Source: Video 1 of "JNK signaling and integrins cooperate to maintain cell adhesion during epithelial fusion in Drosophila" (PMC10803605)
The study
The authors film living Drosophila embryos during late dorsal closure, the stage when the lateral epidermis of the two sides and the amnioserosa (an extraembryonic single-layered epithelium on the dorsal side) change shape and position. They compare wild-type embryos with JNK signalling and integrin mutants.

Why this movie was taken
It is the wild-type reference for the mutant movies. The label reads w/FM7; Ubi-LifeAct-YFP. LifeAct-YFP, expressed ubiquitously, marks filamentous actin (greyscale, brighter means more signal). Single panel, dorsal view, anterior left, time-lapse confocal microscopy; the methods describe images compiled from 20-30 optical sections. The epidermal cells bordering the amnioserosa are called the leading edge. Scale bar 30 µm. The printed clock runs from 00:00 to 18:48 over 95 frames, without units; it is probably hours:minutes (about 12 min per frame), but the methods state one image every 5 min, so the true interval is unsure.

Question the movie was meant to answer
How are actin and the shape and position of the epidermis and amnioserosa arranged in a wild-type embryo, and how do they change over time?

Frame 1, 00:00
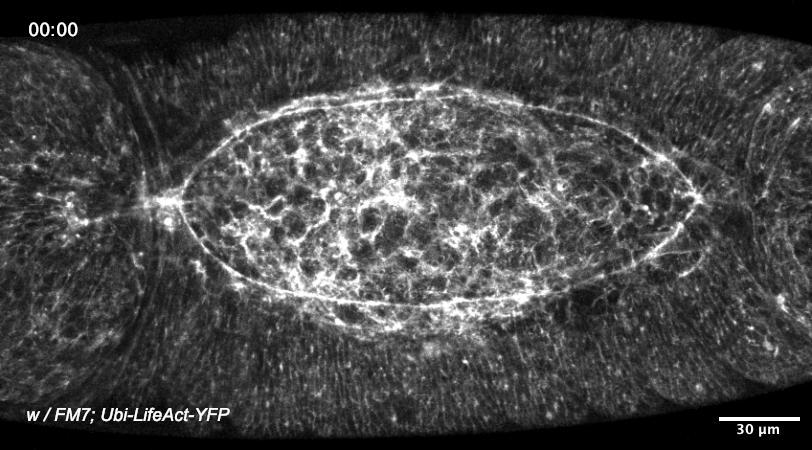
Dorsal closure is under way: the two epidermal sheets still flank a broad, eye-shaped amnioserosa, roughly 190 µm long and 80 µm wide. From other work, the amnioserosa's contracting actomyosin pulls the sheets together, a supracellular actin-myosin cable in the leading edge tensions and straightens the margin, and leading-edge protrusions match and zip the sides at the two corners (canthi). JNK signalling in leading-edge cells supports the cable and protrusions, while integrins help hold amnioserosa, epidermis and yolk together. This wild-type embryo shows how these parts normally coordinate, as a baseline for embryos lacking JNK signalling or integrin.

LifeAct shows a nearly continuous, smooth F-actin line along the leading edge, consistent with a cable under tension, although a still frame cannot measure force. The line converges to a point at each canthus, with dense actin at the anterior one, so zippering geometry is already established. The lateral epidermal cells are drawn out dorsoventrally, as expected of tissue stretching toward the midline. The amnioserosa has patchy, bright actin around darker areas, probably a mixture of cell borders and cortical networks. Similar mesh extends just beyond the cable along both flanks; this is probably amnioserosa tucked beneath the epidermis, superimposed by the projection.

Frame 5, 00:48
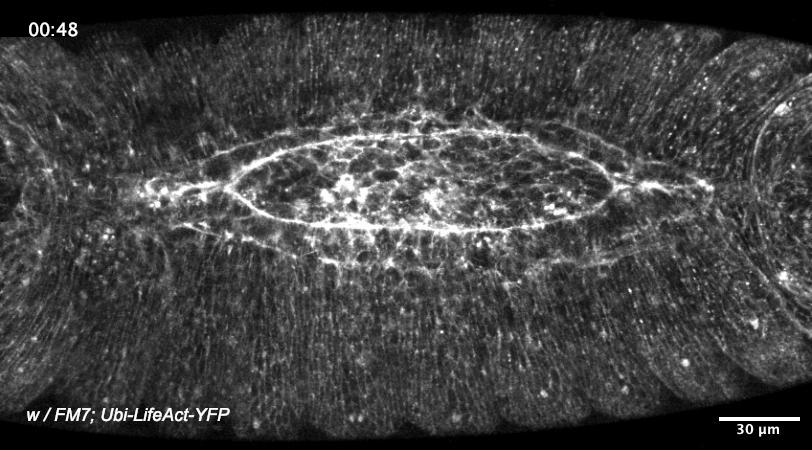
The epidermis is closing over the amnioserosa by two routes at once: the margins approach steadily, and both canthi zip inward. The opening bounded by the LifeAct-marked cable narrows from about 80 to 36 µm and shortens from about 195 to 145 µm, losing roughly two-thirds of its area. The posterior canthus leads at this stage, advancing about 30 µm against nearly 20 µm for the anterior one. The cable stays smooth and continuous, consistent with sustained tension, and actin-rich seams now trail behind both canthi.

A second, fainter outline has emerged outside the cable, along both flanks and beyond the canthi. This strengthens the idea that amnioserosa lies beneath the advancing epidermis; in the study's wild-type Moe-GFP embryo, polygonal cells can be followed under the epidermis in the same place. That outer boundary draws inward at mid-embryo nearly as far as the cable, so amnioserosa contraction probably accounts for much of the shrinkage, with epidermal overlap adding to it. Integrin-dependent adhesion could hold these stacked layers together, but LifeAct does not show it.

Near the end, the fold bordering the head shifts about 30 µm anteriorly while the anterior seam stays put, probably reflecting head involution.

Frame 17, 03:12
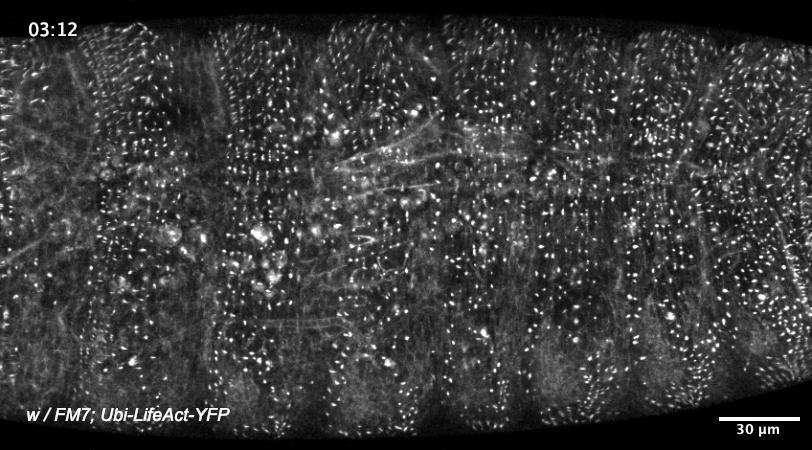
The epidermis finishes closure, takes down the seam and turns its actin to cuticle patterning. The anterior canthus now zips farther and faster than the posterior one (roughly 75 versus 25 µm between 00:48 and 01:36), reversing the earlier posterior lead, and the flanks meet at about 01:48–02:00. The midline stays actin-rich at first, then fades to a faint line by 02:48 and is lost as a continuous seam by 03:12. This suggests that the cables disassemble once the sheets fuse.

Bright apical-looking LifeAct puncta, sparse and mainly posterior at 00:48–01:00, multiply in segmental bands until they cover both flanks by about 02:30 and cross the former midline. Many lengthen into short, aligned spikes. They are probably the actin bundles that shape dorsal hairs and denticles, so this differentiation begins before closure ends. In the study's JNK-pathway mutant (hep1), similar puncta form around a still-open back, so they probably do not need fusion.

The second outline also collapses inward, leaving lines beside the seam; these could be compacted amnioserosa or, alternatively, cardioblast rows. Long oblique fibres emerging by 03:12 are probably muscle beneath the epidermis. Bright rounded bodies could be amnioserosa remnants or macrophages; LifeAct cannot distinguish them.

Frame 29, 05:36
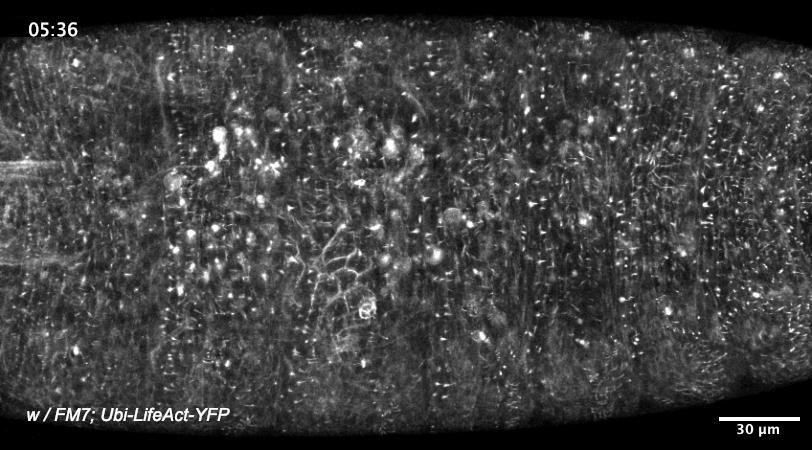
The epidermis has moved from closing the back to building its surface. The LifeAct puncta, still short in ordered rows at 03:12, lengthen by 03:48–04:24 into tapered spikes, many aligned along the anterior–posterior axis. This supports the idea that they are actin bundles pushing out dorsal hairs under planar-polarity control. Even as they lengthen they begin to fade: over the anterior flank they dim and become fewer from about 03:36, many curve by 04:12–04:36, and the posterior rows follow from about 04:48. Probably the bundles are dismantled as cuticle takes over the hair's shape, in an anterior-to-posterior order, although deeper tissue entering the projection could also mask them. The segmental grooves flatten over most of the trunk, and no midline seam reopens.

Beneath, bright rounded bodies collect near the midline around 04:00, then regroup, persisting to 05:36. They fit amnioserosa debris and macrophages, and may also be carried by moving organs.

The oblique fibres shift, come and go without repeating by segment, so visceral gut muscle now seems likelier than body-wall muscle. From about 05:00 a polygonal actin network comes into view at mid-embryo, perhaps gut surface, and two longitudinal bands lie anteriorly, possibly muscle.

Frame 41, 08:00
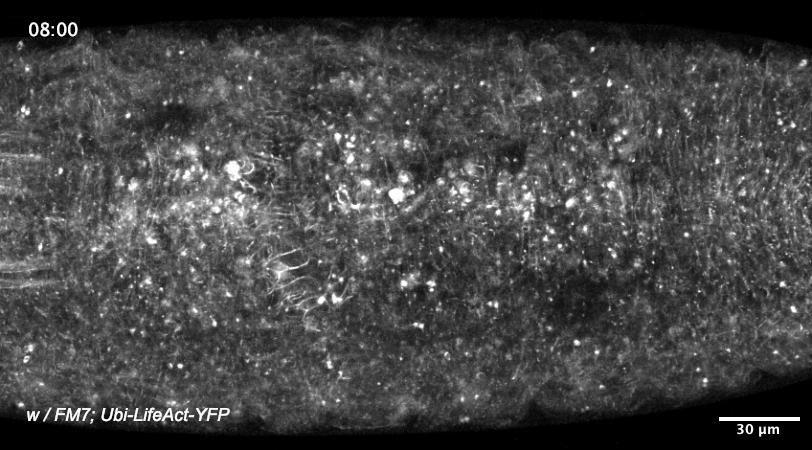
The epidermis is winding down its hair-building actin while the organs beneath keep rearranging. The segmental LifeAct rows thin to short dots, lingering longest toward the posterior until about 07:12, and are largely gone by 08:00. Internal structures stay bright, so bleaching alone is an unlikely cause. This supports bundle disassembly, probably as cuticle stabilises the hairs, although a shift in focal depth could contribute. Near the posterior end a segmental furrow, notched at both flanks, persists until about 07:36 and is smoothed out by 08:00, so the flattening of the body wall reaches that end last.

The polygonal network persists but repeatedly deforms: its strands converge by 06:00, spread into a mesh by 06:48, lengthen across the body by 07:12, then dwindle to a few curved strands. This back-and-forth suggests a deep sheet, such as gut surface, being pulled or shifted through the imaged depth. Arched fibrous borders beside it at 07:12–07:36 could be visceral muscle around gut chambers.

Rounded bodies gather into a midline belt by 08:00. Gut movement could carry them there, or macrophages could migrate. The anterior longitudinal bands change position and resolve into several parallel fibres, strengthening their identification as muscle; contraction is possible but not resolved.

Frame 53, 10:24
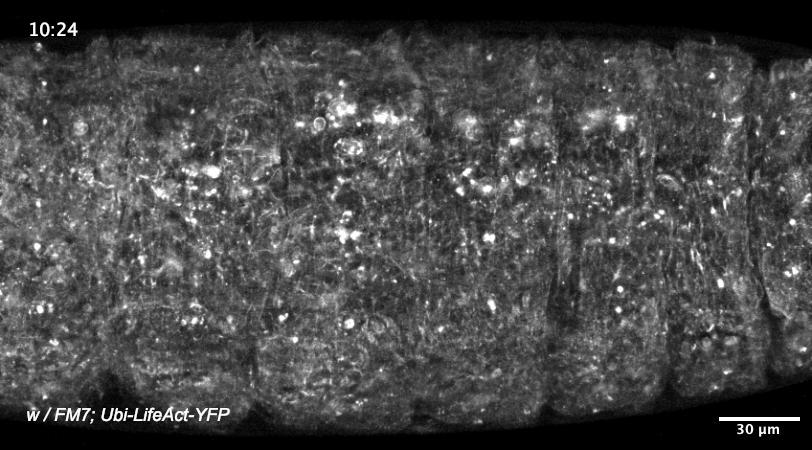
The body wall is folding into segments again while the gut-like network drops out of view. Transverse grooves, with notches where they meet the flanks, return first near the posterior end around 08:48–09:12, where the last furrow had smoothed out before 08:00. They deepen there by 10:00 and by 10:24 recur along most of the trunk, roughly 40–60 µm apart, as expected for segments. In the study's integrin (Mys-GFP) embryo, transverse muscle attachments line every segment border, and in other embryos brief muscle twitches start at about stage 16, before nerve-driven movement [PMC3631234]. Muscle shortening therefore probably buckles the epidermis. Epidermal shaping under new cuticle could also contribute; frames this far apart cannot resolve twitches.

The polygonal network briefly spreads into a wide mesh at 08:24–08:48, with ladder-like parallel bars beside it, then breaks into fragments and is nearly gone by 10:00. The bars support visceral muscle, and the loss probably reflects the gut moving out of the imaged depth rather than actin disassembly.

The midline belt of rounded bodies splits into clusters, many shifted toward one flank. Some show actin rings at 10:12–10:24, compatible with macrophages or cell remnants.

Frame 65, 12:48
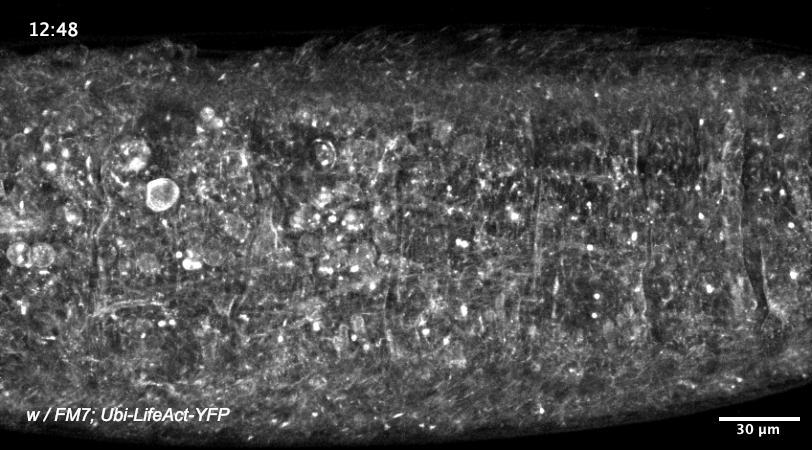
The body wall is now folding and unfolding repeatedly, which points to working muscle rather than a fixed change in epidermal shape. The flank notches soften by 10:48, return at 11:00–11:12, soften at 11:24, cut in deeply at 11:36, then flatten by 12:00. Most transverse grooves blur at 12:24, and several reappear across the back at 12:48 while the flanks stay smooth. This weakens the earlier alternative that epidermal shaping under cuticle makes the folds. The trunk also shifts between frames, so the embryo is probably bending or rolling inside its eggshell. Sampling this sparse cannot reveal contraction rhythm.

In one posterior segment a LifeAct-rich sac, about 15–30 µm long, holds its place from 10:36 to 11:36 while it swells, folds and condenses; it stretches to about 45 µm at 11:48 and is gone by 12:00. A contractile organ such as gut could do this, but its identity is open.

Many rounded bodies move or are carried: a bright cluster gathers near the midline by 11:12, then disperses. One ringed body, about 8–10 µm across, stays in the same segment from 10:24 to 12:00 and one like it is there again at 12:48, so not all drift freely. At 12:48 another, about 12 µm across, has a continuous rim, while others contain bright inclusions. These fit macrophages with engulfed material, unproven. The gut-like network does not return.

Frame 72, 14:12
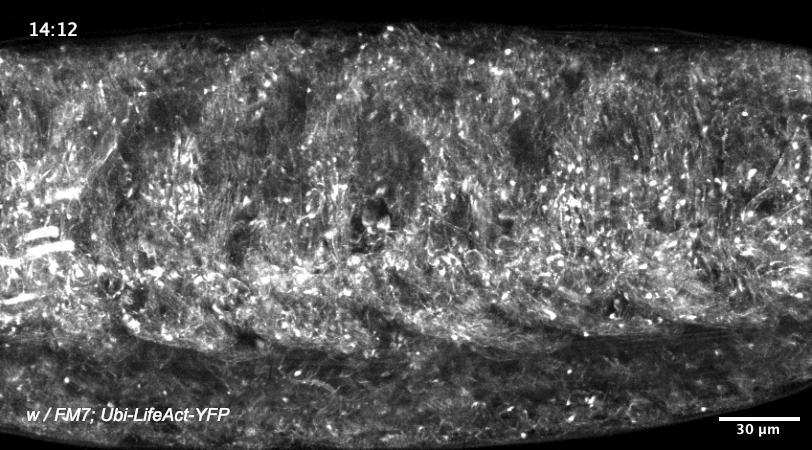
The body wall keeps cycling between relaxed and folded states, then lurches into a new posture. Its grooves vanish by 13:00, flank bulges appear by 13:12, and deep segmental notches mark both sides at 13:36, before the furrows become irregular. This further supports muscle-driven movement. Most rounded bodies disappear with the grooves at 13:00 and return by 13:36, so many are probably loose in the body cavity and carried in and out of the imaged depth. One LifeAct-rich clump, about 12–16 µm across and prominent from 13:24, shifts about 20 µm toward one flank by 13:36, then about 40 µm posteriorly and back toward the midline by 14:00. Shifting back and forth with the tissue fits passive transport or a deforming organ better than directed migration.

At 14:12 the trunk abruptly shows dark patches, fibrous bands and a long oblique edge, most likely because the embryo has rolled or twisted, exposing other tissue, rather than because actin was newly assembled throughout. Some fibres could be lateral body-wall muscle. Several thick, parallel bars anteriorly, about 15 µm long, may be strongly contracted or pharyngeal muscle, but their identity is unresolved.

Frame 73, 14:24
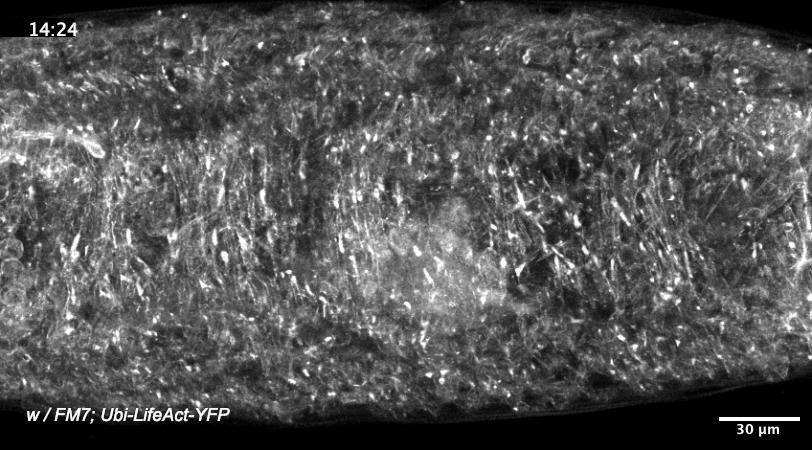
The embryo has changed posture again within one frame, bringing a different arrangement of tissue into the imaged depth. The oblique edge and dark lateral strip of 14:12 are gone, and much of the trunk now shows fine actin fibres running across the body axis in broad, irregularly spaced bands. Such wholesale replacement fits muscle-driven rolling or twisting better than new actin assembly.

The transverse fibres could be lateral body-wall muscles, which in other embryos run dorsoventrally. Among them lie many spindle-shaped LifeAct-rich bodies, about 3–6 µm long and often parallel to the fibres. They may be muscle or tendon attachment sites, or the actin-rich scolopales of stretch-sensing organs, but their identity is open.

The thick anterior bars are no longer visible. Nearby, a process at least 35 µm long ends in a rimmed, hollow-looking bulb about 10 µm long. No cross-bands are resolved along it, so striated muscle is not shown; pharyngeal muscle, part of the larval mouthparts or a trachea could each look like this. The diffuse mid-trunk glow is probably gut or yolk pressed closer to the surface.

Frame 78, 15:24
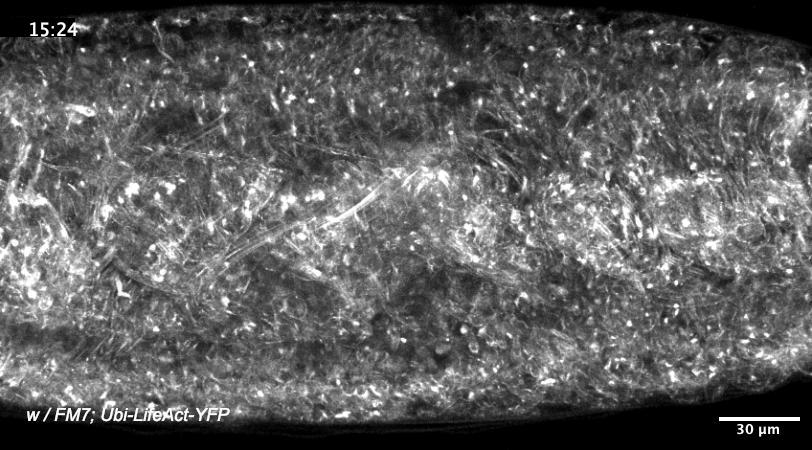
The body wall keeps cycling between folded and smooth, and each movement brings different tissue into the imaged depth. At 15:00 grooves cross most of the trunk, roughly 35–50 µm apart, then nearly all vanish by 15:12. This again fits segmental muscle contraction and relaxation.

While the trunk is folded, the spindle-shaped LifeAct-rich bodies fall into transverse rows along and between the grooves. This suggests they are anchored in or just under the body wall; muscle–tendon attachments remain plausible, but several rows per segment leave other epidermal structures possible. The anterior process reappears as a dense rod at 14:48–15:00, then is lost from view again, so it persists but moves in depth.

Rimmed bodies about 8 µm wide, seen at 15:00, still fit macrophages or cell remnants; a few are also visible at 15:12, so they are not confined to the folded state. By 15:24 an oblique bundle of parallel fibres, at least 90 µm long, runs along the body for about one and a half segments. Longitudinal gut muscle or a serial chain of body-wall muscles could produce it; trachea is less likely but not excluded.

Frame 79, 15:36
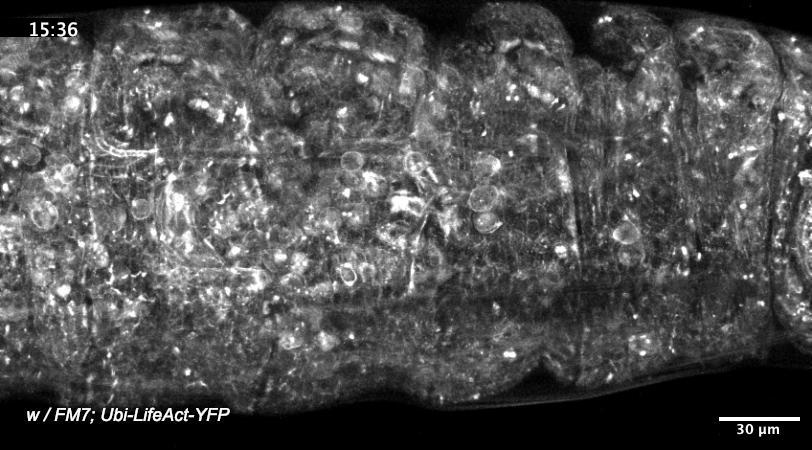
The body wall has contracted again, and the embryo has taken a new posture within one frame. Segmental furrows return, most deeply along one flank, where they pinch the wall into bulges about 60 µm long anteriorly and 35–40 µm posteriorly; a groove near the posterior end spans almost the full width. The opposite flank has only shallow notches, so muscles probably shortened more on one side, although rolling could make the folding look uneven.

The oblique fibre bundle and most spindle-shaped bodies are lost from view, while rounded bodies with LifeAct rims, about 7–10 µm across, reappear along the back. Their return with folding, as at 13:36 and 15:00, supports passive carriage by body fluid or shifting organs; whether they are macrophages or cell remnants is still unknown. A curved set of parallel fibres with ladder-like crossbars appears anteriorly, and a bright branching structure at mid-trunk. Visceral muscle or tracheal branches could produce these. Replacement this abrupt and widespread fits tissue movement better than actin turnover.

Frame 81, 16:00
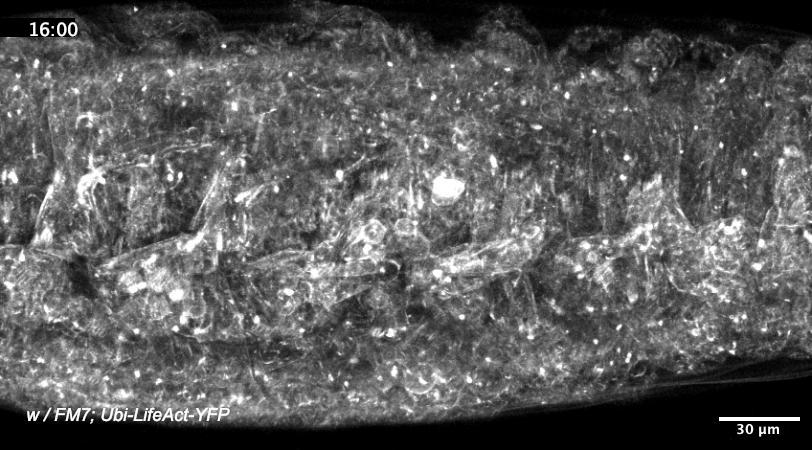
The embryo probably rolls about its long axis while its body wall goes from deeply to shallowly folded. At 15:48 an L-shaped set of bright fibres, probably the curved anterior set of 15:36, lies about 45–50 µm farther toward one flank but hardly shifted along the body. Such sideways displacement supports rolling, as muscles pull against the confining eggshell. A similar L lies roughly one segment behind it, near a shared longitudinal line. This segmental repeat favours tracheal branches or body-wall muscle over the visceral muscle suggested earlier.

By 16:00 most trunk-crossing furrows have faded, although bulges persist along one flank. A sawtooth boundary now runs lengthwise, with straight, oblique LifeAct-rich fibres meeting at peaks about 50–60 µm apart. These are probably segmental muscles converging near attachment sites; the edge of fat body or a longitudinal fold could contribute. Rimmed bodies, clustered at 15:48, are mostly lost from view, again fitting passive carriage. One dense clump about 12 µm across remains unidentified.

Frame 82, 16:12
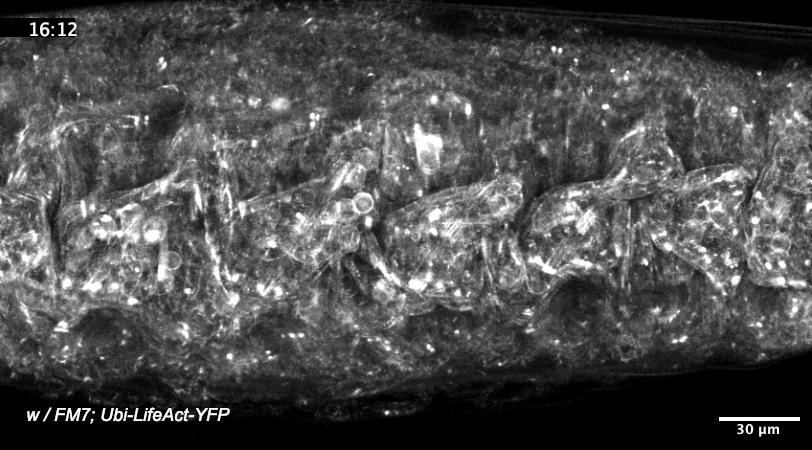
The body wall keeps its segmental folding, but the folds now lie in a different place as the embryo rolls slightly further. The flank bulges of 16:00 are gone, while the sawtooth boundary has moved about 15–20 µm toward that flank and sharpened into smooth-edged lobes separated by deep clefts. The dense clump moves the same way by about 17 µm, and about 7 µm anteriorly, as it elongates, probably deformed by the surrounding tissue. This shared shift supports rolling, while the sharper clefts suggest renewed muscle shortening or simply a better view of existing folds.

LifeAct-rich fibres run across the body axis in short parallel groups between several lobes. They fit lateral transverse muscles, though stretch-sensing chordotonal organs could look similar. The lobes could be buckled wall or fat body.

Rimmed bodies, about 6–9 µm across, some with bright inclusions, become clearer within the lobes. Several match bright spots from 16:00 displaced with the tissue, supporting passive carriage over active migration; their identity stays open.

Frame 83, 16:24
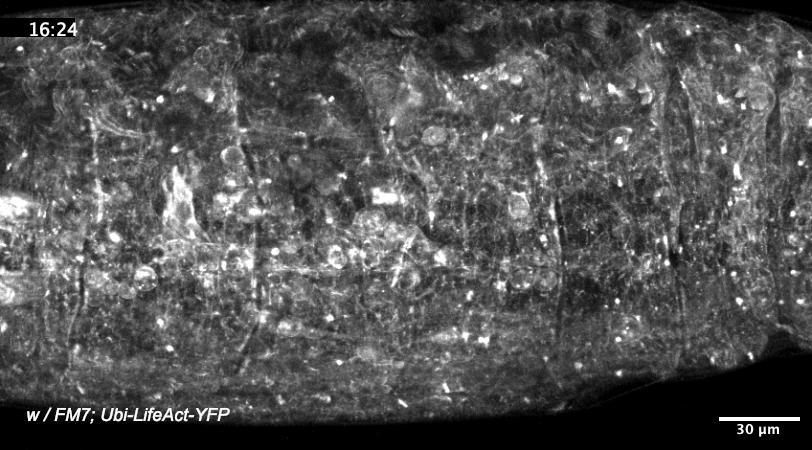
The body wall has relaxed from deep, uneven folding into a smoother, more evenly segmented posture, again within one frame. The lobes and clefts of 16:12 are gone. Narrow, nearly straight furrows now cross much of the trunk, about 55–65 µm apart anteriorly and 35–45 µm posteriorly, matching the smaller posterior segments. Losing every lobe at once fits a transient buckle of the wall or a view of the flank, now rolled away; fat body carried out of the imaged depth remains possible.

LifeAct-rich streaks line several furrows, probably muscle ends or attachment sites near segment borders, although folded epidermis could also brighten there.

Rimmed bodies, about 7–10 µm across, remain but are scattered over several segments instead of confined to the lobes. This favours passive carriage, but individuals cannot be matched across the jump. Nor can the dense clump: a spiky, roughly 25 µm LifeAct-rich structure lies far anteriorly, and may be different tissue.

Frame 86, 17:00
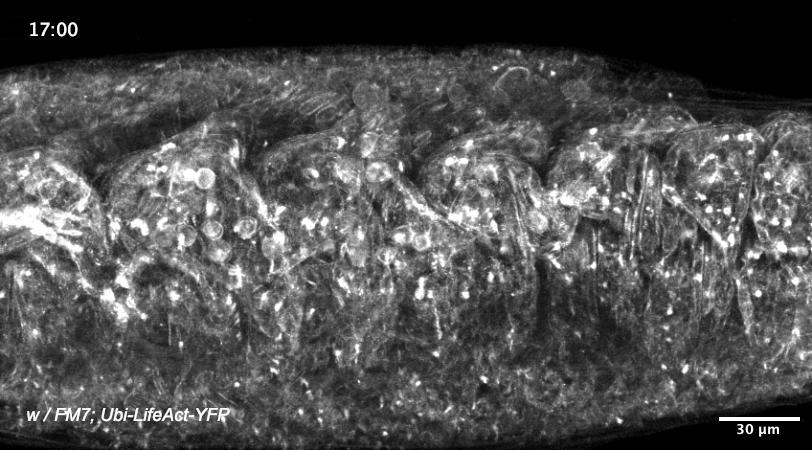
The body wall passes through a full fold–relax–fold cycle, returning to two familiar postures. At 16:36 deep bulges mark both flanks and short LifeAct-rich bodies crowd the back, as in the folded state at 15:00. By 16:48 the wall is smooth again, with narrow furrows close to their 16:24 positions. Such quick recovery fits muscle contraction and elastic recoil, though frames this sparse cannot time either.

At 17:00 the lobes and clefts of 16:12 return, spaced about 55–60 µm anteriorly and 35–45 µm posteriorly, much like the furrows. This makes the lobes a recurring segmental feature, probably buckled wall brought into view by rolling, although fat body could fill them. Oblique fibres repeat in several segments, alongside parallel transverse fibres up to about 40 µm long posteriorly. The repeat strengthens their reading as body-wall muscles; chordotonal organs remain possible for the oblique ones.

Rimmed bodies, about 7 µm across, again lie mostly within lobes, supporting passive carriage.

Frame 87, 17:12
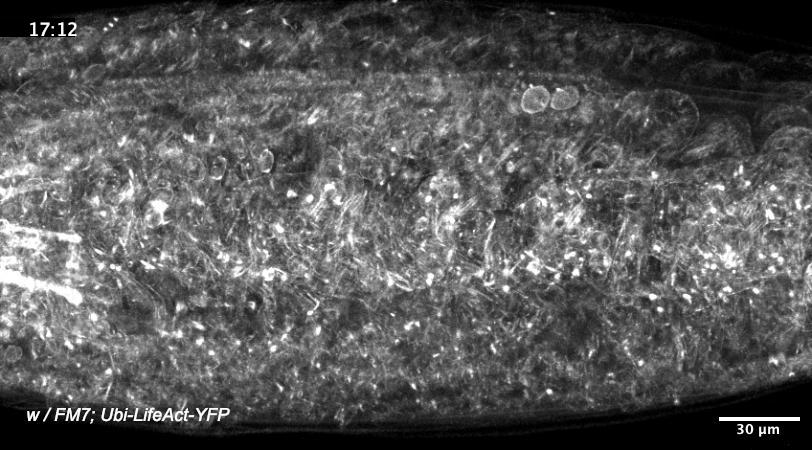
The body wall unfolds again over most of the trunk, while the embryo probably stays rolled. The lobes and clefts of 17:00 vanish together, leaving rounded bulges only along one posterior flank, so relaxation is uneven or the roll has hidden the remaining folds. A dim lateral strip still runs along the same flank, and the anterior furrows and the branching fibre set beside them, which mark the dorsal view at 16:48, do not return, so a roll back to dorsal is not supported. Spindle-shaped LifeAct-rich bodies again crowd the trunk, many lying obliquely, as expected if they are fixed near the body wall and reappear when it flattens.

Anteriorly, the irregular bright mass gives way to two thick, blunt-ended rods, at least 30 µm long and about 20 µm apart. Their pairing suggests bilateral structures flanking the midline, perhaps pharyngeal muscle or arms of the larval mouthpart skeleton; cuticle autofluorescence could add to the latter's brightness. The dense rod of 15:00 may have been one of this pair.

Two touching rimmed bodies, about 10 µm across, now lie near one flank. They cannot be matched to earlier ones, and passive carriage remains likeliest.

